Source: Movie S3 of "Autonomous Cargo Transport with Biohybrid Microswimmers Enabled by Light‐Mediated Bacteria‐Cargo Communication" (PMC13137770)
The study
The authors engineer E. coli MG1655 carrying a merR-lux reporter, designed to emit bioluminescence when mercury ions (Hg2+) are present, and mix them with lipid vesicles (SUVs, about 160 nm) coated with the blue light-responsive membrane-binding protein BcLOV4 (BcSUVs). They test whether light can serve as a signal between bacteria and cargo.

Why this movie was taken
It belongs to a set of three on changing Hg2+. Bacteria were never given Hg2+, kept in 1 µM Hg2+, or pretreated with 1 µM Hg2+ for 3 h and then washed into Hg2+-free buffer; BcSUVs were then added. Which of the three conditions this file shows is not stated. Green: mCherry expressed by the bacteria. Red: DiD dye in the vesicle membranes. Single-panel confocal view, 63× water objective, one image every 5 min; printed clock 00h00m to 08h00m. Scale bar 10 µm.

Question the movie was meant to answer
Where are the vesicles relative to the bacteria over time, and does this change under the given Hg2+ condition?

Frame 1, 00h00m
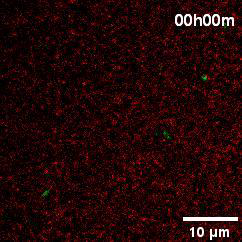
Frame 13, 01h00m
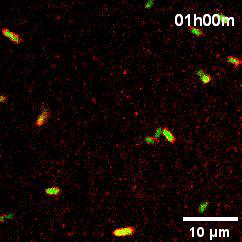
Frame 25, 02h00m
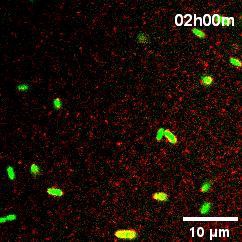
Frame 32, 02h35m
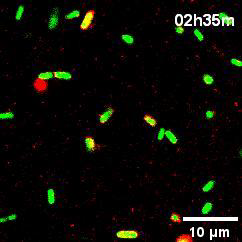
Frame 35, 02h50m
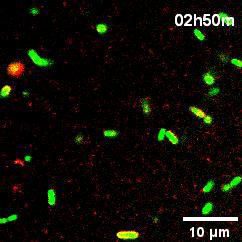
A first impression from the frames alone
Vesicles load onto bacteria within minutes but leave over hours, far slower than BcLOV4 dark reversion. Frames: DiD haze without rims at 0 h, clear rims by 5-10 min, then loss from most settled cells mainly between 1 h and about 3.5 h while their mCherry does not fall; passing cells also become mostly bare. Knowledge: BcLOV4 reverts in seconds in the dark, so reversion cannot set an hours-long decline. Inference: the clock is probably decay of the light signal (lux proteins, or their substrate, oxygen or reductant), or a bound state that outlasts the light. The time course fits cells already emitting when vesicles arrived and then losing the signal, but neither Hg2+ condition nor light output is shown.

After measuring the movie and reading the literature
Vesicles leave bacteria slowly after mercury removal
Light-sensitive vesicles coat glowing bacteria within about ten minutes and come off over hours after the mercury trigger is washed away, which the paper already plots and explains by the bacteria's fading light.

The observation is real, in fewer cells than 'all settled cells'. In the first frame the vesicle dye is a haze; by 5-10 min four settled bacteria wear red rims, and a fifth lands already coated. Of nine settled cells, five are strongly coated and all five lose dye, two are weakly coated and decline, and two never clearly load. Three of four unclipped cells hold their coat to about two hours; the right-edge cell declines earlier. Half-times are 2.6 h for two cells and 3.3-4.2 h for a third. Coated settled objects fall from 64% to 7% and passing ones from about 70% to 32%. mCherry rises, which exaggerates the colour change without causing it.

The cause is untested here: light in this well was not measured and no reloading pulse was given. The paper identifies the condition. The field is the Fig 5C row 'Hg2+ removed'. The authors state that vesicles bind quickly after wash-out and detach later, plot it for 8 h in Fig 5D, plot the light falling in 1-2 h in Fig 5B, and blame loss of lux products. Their chemotaxis controls show the same slow release at low Hg2+. The reader's main inference is the authors' own.

Evidence against a simple account: under constant Hg2+ the one cell I could follow also fades after 2.5 h, and display-unit counts there fall too. Bleaching may explain part of the slow tail. Late losses of about 0.13 per h bound it; four of four unclipped cells lost 0.3-1.1 per h around 2 h, faster than that bound. An earlier argument from the bottom rod is withdrawn because its red is clipped.

The remaining point is the time-scale gap: release takes minutes in the dark but hours here. Light does not reach zero after wash-out, so a saturable surface with fast exchange could hold vesicles. A rough model on eye-read points gives much of the tail but misses the flat first hour and the late fall; a 20 min off-time fits slightly better. In a related chemiluminescence study BcLOV4 beads came apart as light faded, and low residual light did not hold them, which leaves modest extra retention open.

Verdict: confirmed, and already reported and explained in the source paper; the lag is a small unremarked detail seen in one movie.

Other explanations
1. DiD bleaching. Not excluded as a contributor. My first argument, from the bottom rod's slow early loss, fails because that cell is clipped then. What remains: late rates in unclipped or little-clipped cells (bottom rod 0.12-0.14 per h, round cell 0.11-0.15) bound steady bleaching, if vesicle loading adds nothing; 4 of 4 strongly coated unclipped cells lose 0.3-1.1 per h between 1.8 and 2.75 h, above that bound. About half the signal also goes in 2 h in Fig S11D, scanned every 20 min. But 0.13 per h over 8 h could remove about 65% of a signal, so the slow tail may be largely bleaching; settled cells end barer than passing ones (7% v 32%); and the followed constant-Hg2+ cell also fades. About 10% as main cause, likely as part of the tail. 
2. Bound state that outlasts the light (many bonds, lipid transfer, partial fusion). For: 3 of 4 cells hold a coat to about 2 h after bulk light has fallen; a 20 min off half-time fits slightly better (rmse 1.38 v 2.05). Against: minutes-scale release in Fig 4D; bulk light is from a shaken plate at 30 C, not this well. About 15% that it matters. 
3. Depletion or clumping of free vesicles. For: background red falls; red clumps appear in both Hg2+-treated movies. Against: averaged constant-Hg2+ curve in Fig 5D stays high. About 10%. 
4. Focus drift. May explain the dim first frame and green rise; not red falling while green holds. 
5. Green leaking into red: sets the late floor only.

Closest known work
PMC13137770 (source, opened): same experiment, same field, same rise and fall, same lux-decay explanation. 
PMC10793642 (opened at passages): BcLOV4-coated beads aggregate under chemiluminescence and come apart as light fades within about an hour; dark half-time quoted as 18.5 s; residual photon counts were too low to hold aggregates. Same: release set by decay of an internal light source. Differs: beads and luminol, no living sender, faster, and its threshold speaks somewhat against low residual light holding vesicles. 
Left as new: only the unremarked lag between bulk light and vesicle loss. Searches gave nothing closer; other hits read only as openings.

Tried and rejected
Bottom-rod argument against bleaching: withdrawn, red is clipped. Green rise as the whole effect: rejected, red alone falls. Repeated frames: none. First tracking of the lower-left rod fell on empty background; re-measured. All-object counts included clumps and noise: by that count passing objects over red 40 end at 51% here and 45% under constant Hg2+, so they do not separate the conditions. Green-object counts miss strongly red, weakly green cells under constant Hg2+ (0 settled objects in its first hour), so I do not use them to contradict Fig 5D.

